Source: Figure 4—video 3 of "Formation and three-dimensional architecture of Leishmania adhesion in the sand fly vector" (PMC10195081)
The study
Leishmania mexicana is a single-celled flagellated parasite. In the sand fly, a form called the haptomonad is attached by its flagellum to the stomodeal valve of the gut. The authors study this attachment by volume electron microscopy in the fly, and by light microscopy of cultured promastigotes (the free-swimming form) placed on glass, where they can become haptomonad-like cells.

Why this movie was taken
It is one of a set of time-lapse recordings following single live cells as they interact with glass. Log-phase promastigotes were cultured in a glass-bottom dish for 12 h, the dish was washed five times with fresh medium, and cells were filmed with a 63× objective at 28 °C with 5% CO2. Single bright-field panel; no fluorescent marker is shown and no drug treatment is mentioned. The strain in this clip is not stated separately. The movie covers about 1.5 h, played at 500× speed; the exact frame interval is not given and no clock is printed. Scale bar 10 µm.

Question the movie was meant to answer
How do the cell body and flagellum behave relative to the glass over time?

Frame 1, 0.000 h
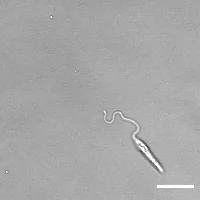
This is a single *Leishmania mexicana* cell, a promastigote whose spindle-shaped body is held in form by microtubules beneath its membrane. One flagellum emerges from a pocket at the anterior end, driven by a microtubule axoneme with a paraflagellar rod alongside. In swimming promastigotes, waves usually run from flagellar tip to base and pull the cell along flagellum-first. The same organelle can also become an anchor: in haptomonads from the fly, the flagellum is short and enlarged and grips the valve lining through a filament-rich attachment plaque. The movie asks how a cell gets from one use to the other on glass, and which part makes contact.

At this moment the cell still has promastigote form. Its body is slender, about 12 µm long and tapered toward the posterior, and its thin flagellum is longer than the body, roughly 18 µm along its curves, with no obvious swelling or shortening. The cell has probably gained some hold on the glass, since the dish was washed five times, and the flagellum is in focus along its length, so it lies close to one plane. One frame cannot show whether those bends are a beat caught mid-wave or a flagellum stuck in a curved shape, nor whether the body itself is held.

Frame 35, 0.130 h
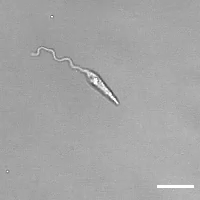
The parasite is travelling flagellum-first rather than anchoring, but it does so in stops, bursts and reversals. Over about 8 minutes its body ends roughly 22 µm ahead of where it began, while specks on the glass stay put, so the cell itself has moved. It first stepped about 5 µm forward, slipped back past its starting point, and lingered there for about a minute, shifting only 1–2 µm. It then advanced nearly 30 µm in the last 5 minutes, in jumps of up to 8 µm between views about 15 seconds apart and with one backward jump of 5–6 µm.

The flagellum's bends differ from moment to moment and its outer part briefly blurred, so it is flexing and probably lifts off the glass at times. This answers the earlier question: it is not stuck in a curved shape, and neither it nor the body is held at a fixed point, so any grip is weak or reversible. Net speed is a few micrometres per minute, whereas free promastigotes swim micrometres per second. The jumps alternating with pauses suggest short bursts of propulsion broken by transient contacts with the glass, although the beat itself is not resolved.

Flagellar length is about unchanged, with no visible shortening or swelling. The broader-looking anterior body may just reflect rolling.

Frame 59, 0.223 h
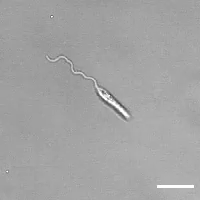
The parasite's forward travel has stalled, and the cell now hovers over one patch of glass while its flagellum keeps changing shape. In the first minute and a half it darted back and forth along its own axis, by 5–13 µm between views about 15 seconds apart, ending some 10 µm behind its starting point before regaining roughly half of that. For the last 4 minutes it has stayed within about 3 µm, ending some 5 µm behind its start. The earlier flagellum-first run was therefore a brief excursion, not sustained travel.

The posterior end and flagellar tip shifted little during this pause, while the flagellum between tip and body rebent and the body swung by several degrees. The cell is probably loosely tethered, but where is unclear: tip, body, or several short-lived contacts. The alternating darts argue against steady one-way drift; released tension or switches to a reversed, base-to-tip beat, which Leishmania can produce (PMC7595685), would fit better. Views this far apart cannot show wave direction, since the beats run at several to about 25 per second.

The flagellum looked broader mid-interval but was thin again afterward, so this was probably defocus as it left the focal plane. It remains long, with no sign of haptomonad remodelling.

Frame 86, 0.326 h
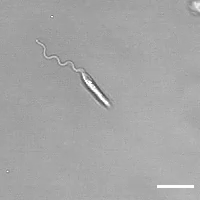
The parasite creeps forward flagellum-first again, but slowly and while reorienting, so its pause was not the start of firm attachment. It slipped back about 2 µm in the first minute, recovered, and ended 5–6 µm ahead of its start, a net pace near 1 µm per minute.

Midway, the posterior end stayed within about 1 µm for roughly two minutes while the flagellar tip swept some 9 µm sideways and the body turned by about 15°. That argues against the tip as a lasting anchor. The cell perhaps pivoted on a weak body contact, although a flagellum steering from the front would also swing the leading end most. The posterior then moved on too, so any such contact was temporary.

The flagellum still re-forms its bends, so its motor machinery is active. Its length is about unchanged; the brief thickening at its base probably reflects a bend out of focus. The broad anterior body becoming slim again supports rolling rather than remodelling.

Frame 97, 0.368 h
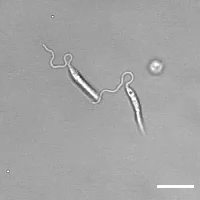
The parasite now draws its body up toward its own flagellar tip, and the flagellum buckles rather than running ahead. Over about 2.5 minutes the body advances roughly 4 µm while the tip stays within about 2 µm. The bend near the base grows steadily and closes into a loop, shortening the straight base-to-tip distance from about 15 to 9 µm, though the flagellum's contour is still near 18 µm. It has folded, not been resorbed.

This pattern suggests a temporary hold at or near the tip, so the earlier argument against a tip anchor applied only to that interval. Altered beating, with strong bends near the base, could also make the loop.

In the last half minute a second slender, long-flagellated promastigote arrives, its flagellar tip reaching the first cell's posterior. It may be touching, or only overlapping in projection. It has a similar loop near its base, so looping alone is not proof of attachment. Neither flagellum shows haptomonad-like shortening or enlargement.

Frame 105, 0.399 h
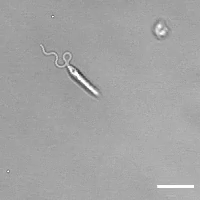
The parasite now holds its place, and its steadiest part is the anterior end with the looped flagellum base. For nearly 2 minutes the loop stays open at about the same size, and it and the body's anterior end stay within roughly half a micrometre. The outer flagellum keeps rebending and its tip wanders by 1–1.5 µm. This weakens the tip-hold idea and makes a contact near the loop more likely, though several contacts could share the load.

The posterior swings by about 5° and looks out of focus, so it is probably not tightly held and may be tilted off the glass. Nearby, a free round body drifts about 10 µm, so the parasite's stillness is not simply due to motionless medium.

The second promastigote had left its spot within about 15 seconds, so any touch was brief; the first cell kept its loop and position. Its flagellum remains long and thin: this is perhaps early adhesion, without visible haptomonad remodelling.

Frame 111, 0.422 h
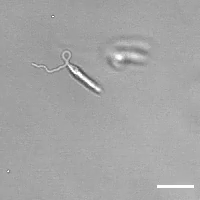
The parasite is now held at or near the looped flagellum base, while the flagellum beyond it stays free and mobile. Over about 80 seconds the loop keeps its shape and moves only about half a micrometre. The outer flagellum keeps rebending, and late in the interval its tip swings back and forth by 6–8 µm between successive views. That argues strongly against a lasting tip anchor here. A contact at the loop or anterior body fits better, although the flagellum might also be stuck to itself where it crosses, which would keep the loop closed without gripping glass.

In the last step the body turns by about 5° around its anterior end, its posterior shifting about 1.5 µm, so the hold still allows pivoting. The nearby round body streaks during that same exposure, so a local flow could have turned the parasite, as could its own beat. That sudden motion makes passive drift, as I described it earlier, less certain.

The flagellum remains thin and about 18 µm long, without visible haptomonad remodelling.

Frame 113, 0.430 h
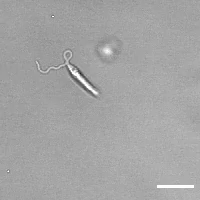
The parasite still pivots around its front end, and the fixed point now looks like the anterior tip or the adjacent flagellar crossing rather than the arc of the loop. In about 30 seconds the crossing barely shifts, while the body turns by about 6° and its posterior swings a little over 1 µm. The loop keeps its size but tilts in the same direction by a similar amount, so body and loop move almost as one unit. This refines my earlier idea of a hold somewhere around the loop: a small contact near the flagellum's exit would fit, although the flagellum could also be stuck to itself there.

Beyond the crossing, the flagellum rebends and its tip hooks over, moving about 1.5 µm. Its motor is evidently still working, and its beat may supply the torque. The neighbouring round body has moved a few micrometres, so flow remains possible, but it could be a motile cell. The flagellum shows no shortening or enlargement.

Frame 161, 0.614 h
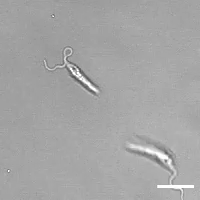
The parasite stays anchored at its front end for the whole 11 minutes while its flagellum folds more tightly against itself. The anterior tip remains within about half a micrometre. The body swings roughly 10° and then returns, and the loop swings with it. Within the first half minute the out-of-focus round body passes directly over the loop and flagellar crossing, and it is gone within two minutes. Neither fold nor hold gives way, and it cannot explain the later swings.

The loop now sits on a stem about 2 µm long, where the outgoing and returning stretches of flagellum appear to lie side by side. The free outer part has dropped from about 10 to 7 µm, but counting the stem twice keeps the contour near 18–19 µm: it has been drawn into the fold, with no clear sign of resorption. Probably the flagellar membranes stick together, or both stretches lie against a shared glass contact. Because the loop moves while the anterior tip does not, the anchor is more likely at the flagellum's exit.

The outer flagellum keeps rebending, and no haptomonad-like enlargement is visible. Another long-flagellated promastigote works at the field's edge for the last minute or two and shows its blurred body by the end, about 15 µm away.

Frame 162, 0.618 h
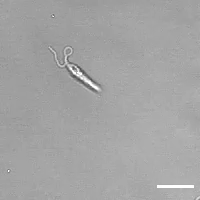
The anchored parasite keeps its front-end hold while a neighbour leaves, so its stillness reflects attachment rather than a general lack of movement in the dish. Within about 15 seconds the second promastigote has gone, apart perhaps from a fragment at the field's edge, in the direction its flagellum pointed. That fits flagellum-first swimming, though the departure itself was not captured.

The first cell's anterior tip and flagellar crossing stay within a fraction of a micrometre while the body pivots about 5°, its posterior shifting roughly 1 µm. This time the loop does not clearly follow. The expected shift is only about 0.3 µm, so this is weak evidence, but it may mean the flagellum flexes at its exit or that the loop has its own contact.

The free outer flagellum swings its tip nearly 4 µm and bends sharply just beyond the crossing. It is still about 7 µm long, so no more has been drawn into the fold. Its beat, or flow from the departing neighbour, could have turned the body.

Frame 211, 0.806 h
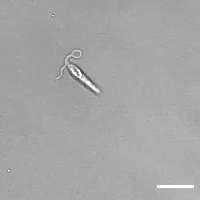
The parasite keeps its front-end anchor for another 11 minutes and feeds more of its flagellum into the fold. The anterior tip stays within about half a micrometre while the body rocks a few degrees each way, ending near its starting angle. A neighbour's flagellum and body reappear at the field's edge in the first few minutes without disturbing it.

The paired stem gradually lengthens from about 2 to 3 µm, and the free outer flagellum falls from 7–8 to about 5 µm. The loop hardly changes size. Counting the stem twice, the contour is still near 18–19 µm, so this is mainly folding, although about 1 µm of resorption could go unnoticed. The two stretches are probably zipping together by membrane adhesion; bending forces from the beat may help feed them in.

Throughout, the stem bends and straightens, swinging the loop repeatedly between ahead of the cell and partly beside the body; the last such swing carries it about 2 µm sideways in roughly half a minute with little change in body angle. Loop and body are therefore not one rigid unit, as I suggested earlier, and a fixed glass contact under the loop is unlikely. The outer flagellum keeps changing direction too, and only in the final view does it point rearward. The stem's thickness fits two strands, not clear haptomonad enlargement.

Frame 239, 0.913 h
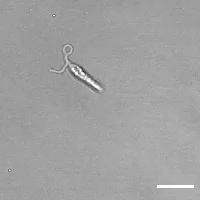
The parasite keeps its front-end anchor for another 6 minutes, but its fold has stopped tightening. Relative to the specks on the glass, the anterior tip barely moves while the body rocks through roughly 10°.

The loop swings on its stem from beside the body to ahead of it and back several times, ending about 45° from where it began although the body has turned only about 5°. It also blurs in some sideways positions, probably leaving the focal plane, so a glass grip under the loop now looks very unlikely.

The stem appears nearer 2 than 3 µm when the loop points forward, and the outer flagellum correspondingly longer, near 6 µm. The pairing may therefore partly unzip and re-close, making my earlier picture of steady zipping too simple; tilt could also foreshorten the stem. The outer flagellum still rebends vigorously, so its motor works.

Another cell's tapered end appears briefly at the field's edge, and about a minute later a motion-blurred cell streaks through some 25 µm behind the parasite; neither dislodges the anchor. The flagellar contour remains near 18 µm, with no haptomonad-like shortening or enlargement.

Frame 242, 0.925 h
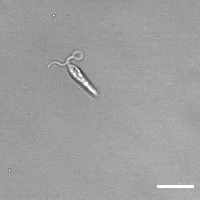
The parasite bends its folded flagellum sharply at the base while its front-end anchor holds. Over about 45 seconds the anterior tip stays almost still as the body turns roughly 10°. The loop swings about 50° in the same rotational sense, mostly in the last half minute, and comes to lie beside the anterior body. Most of that swing is therefore flexing of the paired stem, which is now clearly curved, rather than rotation of the whole cell.

The loop and the posterior move in different directions and the outer flagellum forms new bends, so a simple uniform flow is a poor explanation. Active axonemal bending near the base fits better. The loop also blurs as it swings, suggesting it lifts or tilts away from the glass.

The fold itself is stable: the stem remains a little over 2 µm, the loop keeps its size, and the free part is still about 6 µm. The shorter stem is thus not peculiar to a forward-pointing loop. No resorption or enlargement is evident.

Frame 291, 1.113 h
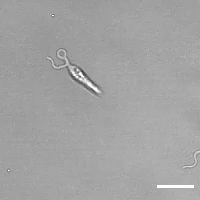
The parasite keeps its front-end anchor for another 11 minutes while its folded flagellum swings back and forth on the paired stem many times. The anterior tip stays within about half a micrometre relative to the specks, and the body ends only about 6° from its earlier angle. The loop turns repeatedly between beside the body and ahead of it, often by 50–60° between views about 15 seconds apart, and happens to end ahead of it, nearly 90° from where it began. The sharp basal bend was therefore one phase of reversible flexing, not a lasting fold. So many reversals fit changing axonemal bends better than a stem simply springing straight, although local flow could add to them.

The stem remains about 2 µm long, the loop keeps its size, and the free outer part, now 6–7 µm, continues to rebend. This fold has thus persisted without the steady zipping I first proposed. The contour is still near 18 µm, with no visible haptomonad shortening or enlargement, so long-lasting attachment here does not require obvious remodelling. By the end, another cell's long flagellum enters the field, too far away to touch.

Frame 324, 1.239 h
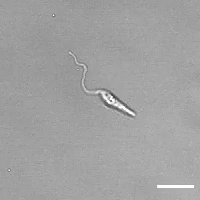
The parasite loses its hold and unfolds its flagellum, so the long attachment was reversible. The fold loosened first: within about 4 minutes its crossing moved from beside the body to 3–4 µm out, leaving a single strand at the base that let the loop flip from one side of the cell to the other, while the anterior body crept only about 1 µm. Between 1.197 and 1.220 h the whole cell then slid about 6 µm rearward, loop included, so nothing in the fold was fixed to the glass.

The cell next stayed within about 1 µm for most of a minute, still looped. Then, between two views about 15 seconds apart, the loop sprang open: the flagellum straightened and its tip went some 8 µm forward while the body hardly moved. Only afterward did the body back up about 4 µm, the tip withdrawing with it. The body's retreat therefore did not draw the loop open; the flagellum's own beating or stored bending strain is more likely.

The opened flagellum is thin and about 16–17 µm long, within about 1 µm of its length before folding, so it had been folded with little or no resorption. A stationary speck now uncovered lies about 3 µm behind where the anterior tip had been. It was on the glass before the cell arrived, so the cell did not deposit it. During the hold the body pivoted around its anterior tip rather than around this speck, which keeps the flagellum's exit as the likelier anchor.

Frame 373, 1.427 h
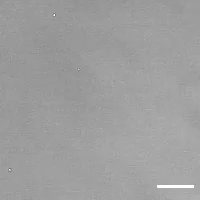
The parasite has left this patch of glass, completing the release that began when its fold opened. About 15 seconds after the previous view it had backed another 5 µm or so, posterior end leading and its long flagellum trailing; by the next view it was gone, and no cell appears over the following 11 minutes. The specks stay in place and in focus, so this is not focal drift.

To clear the field sideways, the whole cell had to cover at least about 30 µm in roughly 15 seconds, about 2 µm per second or more. That is far faster than its net pace in the earlier crawling run and fits swimming with the freshly opened flagellum, but the exit was not captured; lift-off into the medium or a brief strong flow is also possible.

No flagellar fragment remains, consistent with intact detachment. The speck at the former attachment site persists; it was already there before the cell came, so it is debris on the glass rather than residue of this attachment. Roughly 50 minutes of anchoring without visible shortening or enlargement thus ended in release. This was probably reversible early adhesion that never matured into a haptomonad-like attachment.

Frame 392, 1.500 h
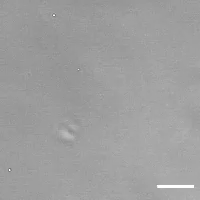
The original attachment site remains unoccupied, and an out-of-focus, two-lobed body about 5 µm long passes through without settling. It enters at 1.465 h and covers roughly 37 µm in the next 2 minutes, keeping nearly the same direction while its lobes change orientation and sharpness. This looks like tumbling above the glass and is probably passive drift at about 0.3 µm per second, though the pace is uneven and weak swimming is possible. Without a visible flagellum or slender body, it could be a rounded or tilted cell, a cell pair or debris; nothing identifies it as the departed parasite.

Drift at this rate would have carried the detached parasite only about 5 µm in the roughly 15 seconds in which it vanished. Comparable drift therefore cannot explain a sideways exit, and swimming remains the better guess, with lift-off still possible. The specks on the glass remain fixed.

Overall, the movie shows a long but reversible hold near the anterior end, with the flagellum folded rather than visibly remodelled, and no lasting haptomonad-like attachment.

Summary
A *Leishmania* promastigote pulls itself along with one beating flagellum, which can also serve as an anchor in haptomonads. Until about 0.33 h this cell moved over the glass in stops, bursts and reversals, with no lasting hold. By 0.368 h it had closed a loop in its flagellum near the base. From about 0.40 to 1.2 h its anterior end stayed within about half a micrometre while the body pivoted. The flagellum folded further, its two stretches running side by side as a stem (0.614 h). The stem flexed back and forth many times (0.806 to 1.113 h), and the free outer part kept rebending, so the motor still worked. The fold then loosened, and the hold failed at about 1.20–1.22 h. Shortly before 1.239 h the loop sprang open while the body was nearly still. The opened flagellum was within about 1 µm of its earlier length, so it had been folded, not visibly resorbed. The cell backed away and was gone by 1.247 h. This was probably weak, reversible adhesion without visible haptomonad remodelling.

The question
The movie answers the question partly. It shows clearly that the anterior end was held for about 50 minutes while the posterior, loop and outer flagellum moved (0.614 and 0.925 h), and that release followed by 1.239 h. It also shows reversible flagellar folding without obvious shortening. The body pivoted around its anterior tip, to within about half a micrometre, which favours a contact at or near the flagellum's exit. In the related *Crithidia*, sustained contact near the flagellar pocket likewise comes first, before the flagellum shortens (PMC11520290).

It does not show which surface gripped the glass. Bright-field gives no direct view of the contact, so the exit point, the adjoining flagellum and the very front of the body all remain possible. The exit itself fell between two views. One cell that never became haptomonad-like cannot show how stable attachment matures, or how common this release is.

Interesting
1. The anchor lay near an older speck but probably not on it. The speck is present at 0.000 h, before the cell arrives, and at 1.500 h. It lay about 3 µm behind the point around which the body pivoted, so debris snagging the body is unlikely, though not excluded. Test: film anchored cells by interference reflection microscopy to see the contact directly.

2. The flagellum paired with itself for over half an hour, then separated. Membrane self-adhesion is plausible but uncertain; a twisted or overlapping loop could look similar. Test: image labelled flagellar membrane in 3D, then use electron microscopy to look for contacts between the strands.

3. The fold may be an early adhesion stage from which this cell backed out. In the companion movie of the adhesion process (Figure 4—video 1), a cell forms a very similar loop, loses its free outer flagellum within about 20 minutes, and goes on to a short, bulb-ended flagellum that stays attached. Here the free part was still 6–7 µm long about 45 minutes after looping, and the fold opened. Looping alone does not commit a cell: the second promastigote at 0.368 h also carried a loop, yet left within about 15 seconds. Confidence is moderate with so few cells. Test: film many cells and score whether loss of the outer flagellum marks the point of no return.

